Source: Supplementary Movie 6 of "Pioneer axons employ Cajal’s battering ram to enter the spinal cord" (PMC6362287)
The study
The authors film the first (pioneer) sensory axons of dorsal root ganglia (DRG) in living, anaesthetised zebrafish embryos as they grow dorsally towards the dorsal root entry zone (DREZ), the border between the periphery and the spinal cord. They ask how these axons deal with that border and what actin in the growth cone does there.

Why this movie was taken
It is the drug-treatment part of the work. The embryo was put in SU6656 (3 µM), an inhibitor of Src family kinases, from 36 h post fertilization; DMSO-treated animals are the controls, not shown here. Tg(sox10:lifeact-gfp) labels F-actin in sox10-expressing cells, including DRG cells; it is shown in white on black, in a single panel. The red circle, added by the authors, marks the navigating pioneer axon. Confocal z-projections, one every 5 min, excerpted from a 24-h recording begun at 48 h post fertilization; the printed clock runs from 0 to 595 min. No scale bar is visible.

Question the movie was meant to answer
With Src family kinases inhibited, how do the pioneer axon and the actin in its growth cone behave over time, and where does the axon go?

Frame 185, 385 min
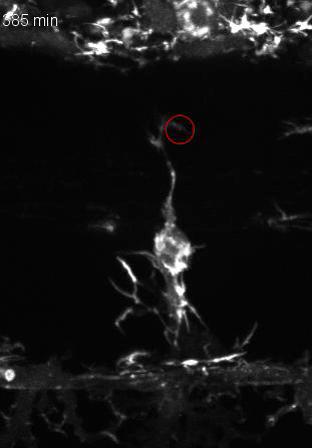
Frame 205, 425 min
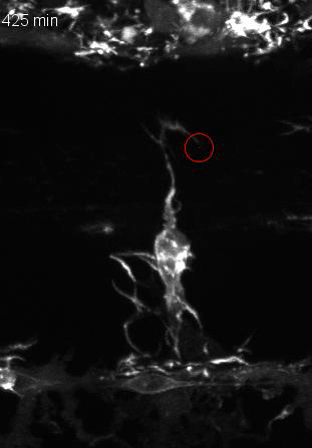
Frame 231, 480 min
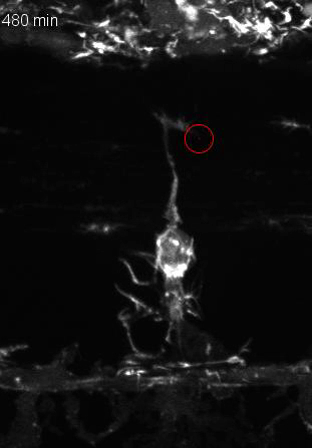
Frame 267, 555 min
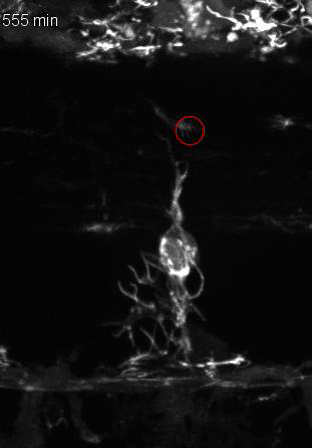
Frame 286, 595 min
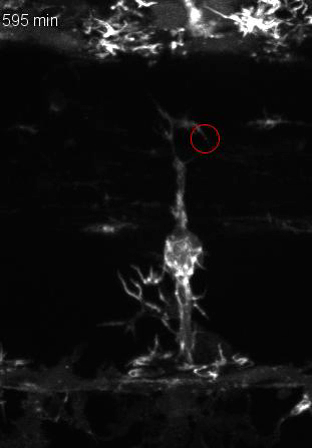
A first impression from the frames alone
A second spiky, Lifeact-positive process lies along the body axis at the pioneer's bend level. Seen: from about 370-390 min a spiky, axis-aligned streak appears at the field edge. By 440-595 min it sits farther inside the field, at nearly the same dorsal level as the bend and on the side the pioneer extends toward. The notes do not mention it. Known: axons of neighbouring DRGs run along the body axis after reaching the DREZ, and sox10 is also expressed in oligodendrocyte-lineage cells of the cord. Inference: it could be a neighbouring pioneer that entered the cord, which would be a counterexample to blocked entry in this same drugged animal. It could instead be a second deflected axon running along the outside of the border, or a cord glial cell. If it is an axon, it marks the DREZ level independently and could attract the pioneer sideways.

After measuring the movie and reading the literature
Second process beside a blocked axon
In one drug-treated fish, while a sensory axon stops and turns at the spinal cord border, a second actin-rich process grows in along the body at the same level; it may be a neighbouring sensory axon, which would fit the paper's own count that about half of the drugged axons still get in.

Sensory pioneers from different ganglia reach the spinal cord border at different times and, once inside, run along the body axis. Is a second actin-rich process in this SU6656-treated embryo such a neighbour, and does it weaken the claim that the drug blocks entry? The deciding tests (depth, cell of origin, lineage marker) cannot be run on this projection, so what follows on identity is inference from one process in one embryo.

The process is real. It enters the right edge at about 325-340 min and, measured against the drifting ganglion, its tip goes from 135 to 60 px away by 600 min, unevenly and with one setback. Bands above and below stay dark. Its level matches the pioneer's sideways arm within about 4 px. The reader missed a dimmer process arriving from the left at the same level.

A spiky end, a trailing shaft and no soma-sized body in view (11-23 px thick, against 28-43 px for a sox10+ cell in Movie 8) favour a process such as an axon. Against that, it ends spindle-shaped, its shaft fades almost to background, and its soma could be outside the field. Movie 8, 1 of 5 other movies, shows a similar process that ends beside an oligodendrocyte-like cell. I give a neighbouring DRG axon about 60%, inside the cord about 45%, and an oligodendrocyte-lineage process about 30%.

Sideways attraction is poorly supported. The pioneer turns when the tip is still about 50 um away, and from 475 to 575 min its marked tip retreats while the streak comes closer. Yet the turn coincides with the streak's arrival in the field and is toward it, and the gap narrows at the end, so a long-range cue is not excluded.

It would not be a counterexample. The paper counts 55% of 20 SU6656-treated axons as entering, from 6 fish, so a neighbour that entered is expected. The legend speaks of this one pioneer. Fig. 5a shows an unlabelled bright tip with a shaft beside the DREZ box, by eye the same process later on, while the authors' arrow marks another spot. The text I read does not mention it; Supp. Figs 4 and 5 do not picture it.

Later work from the same laboratory reports that regions next to ablated ganglia still enter and project in the cord. What is left is one live, unproved example of a known pattern. The original depth stack and a wider field would decide.

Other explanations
(1) Oligodendrocyte-lineage process or migrating precursor in the cord, about 30%. For: sox10 labels them and they sit on DRG sensory axons; Movie 8's process ends next to such a cell; bipolar shape. Against: no soma-sized body in view, but a soma outside the field is not excluded; the same laboratory found sensory-associated ones nearly absent in SU6656-treated segments by 72 hpf (0.091 vs 0.875). (2) A deflected axon outside the border, about 15%: not excluded without depth. (3) Other cell (peripheral glia, skin, pigment, non-DRG neuron), about 10%. (4) Drift, display or repeat-frame artefact: rejected. (5) Streak attracts the pioneer sideways, about 5% (a separate question): the pioneer turns at 325-350 min with the tip about 130 px (about 50 um) off; from 475 to 575 min the circle retreats (+32 to +14 px) while the streak advances (104.6 to 89.4 px). For attraction: the turn does coincide in time with the streak entering the field, is toward the brighter side, and the gap narrows to 35 px at 600 min.

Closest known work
Nearest: PMC9207214 (opened, passages): after ablating four DRGs, 'adjacent regions to the four-ablated nerves still entered and produced spinal projections'; also SU6656 from 36 hpf with entry scored. Same idea that neighbours' central axons mark the tract where a local pioneer is missing; differs by ablation, and it is not a live arrival beside a stalled axon. Left as new: only a single live example beside a stalled axon, identity unproved. PMC6362287 (source, opened): half of drugged axons enter; entered axons form anterior and posterior projections; the streak is not described. PMC6996490 (opened, passages): SU6656 with Taxol, no re-entry of regenerating axons; nothing on neighbours found. PMC5397050 (opened, passages): pioneer entry and ensheathment; nothing on neighbour axons found. PMC4181976 and PMC12885379 seen in search only.

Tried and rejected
Drift (DRG moves the other way), repeated frames (removed), background change (control bands flat). Sideways attraction: mostly against, though timing and side are compatible. Uniqueness of the side: a dimmer left-side process appears. Soma test: no soma-sized body, but it compares movies of different gain and pixel scale and cannot see outside the field. Not testable: depth, lineage, origin. Single-frame 'arm' rows in a check were contaminated by circle pixels and set aside for 8-point medians. Fig. 5a was matched by eye because its pixels were not available to the script. Movies 4 and 5 were not opened (five-movie limit).

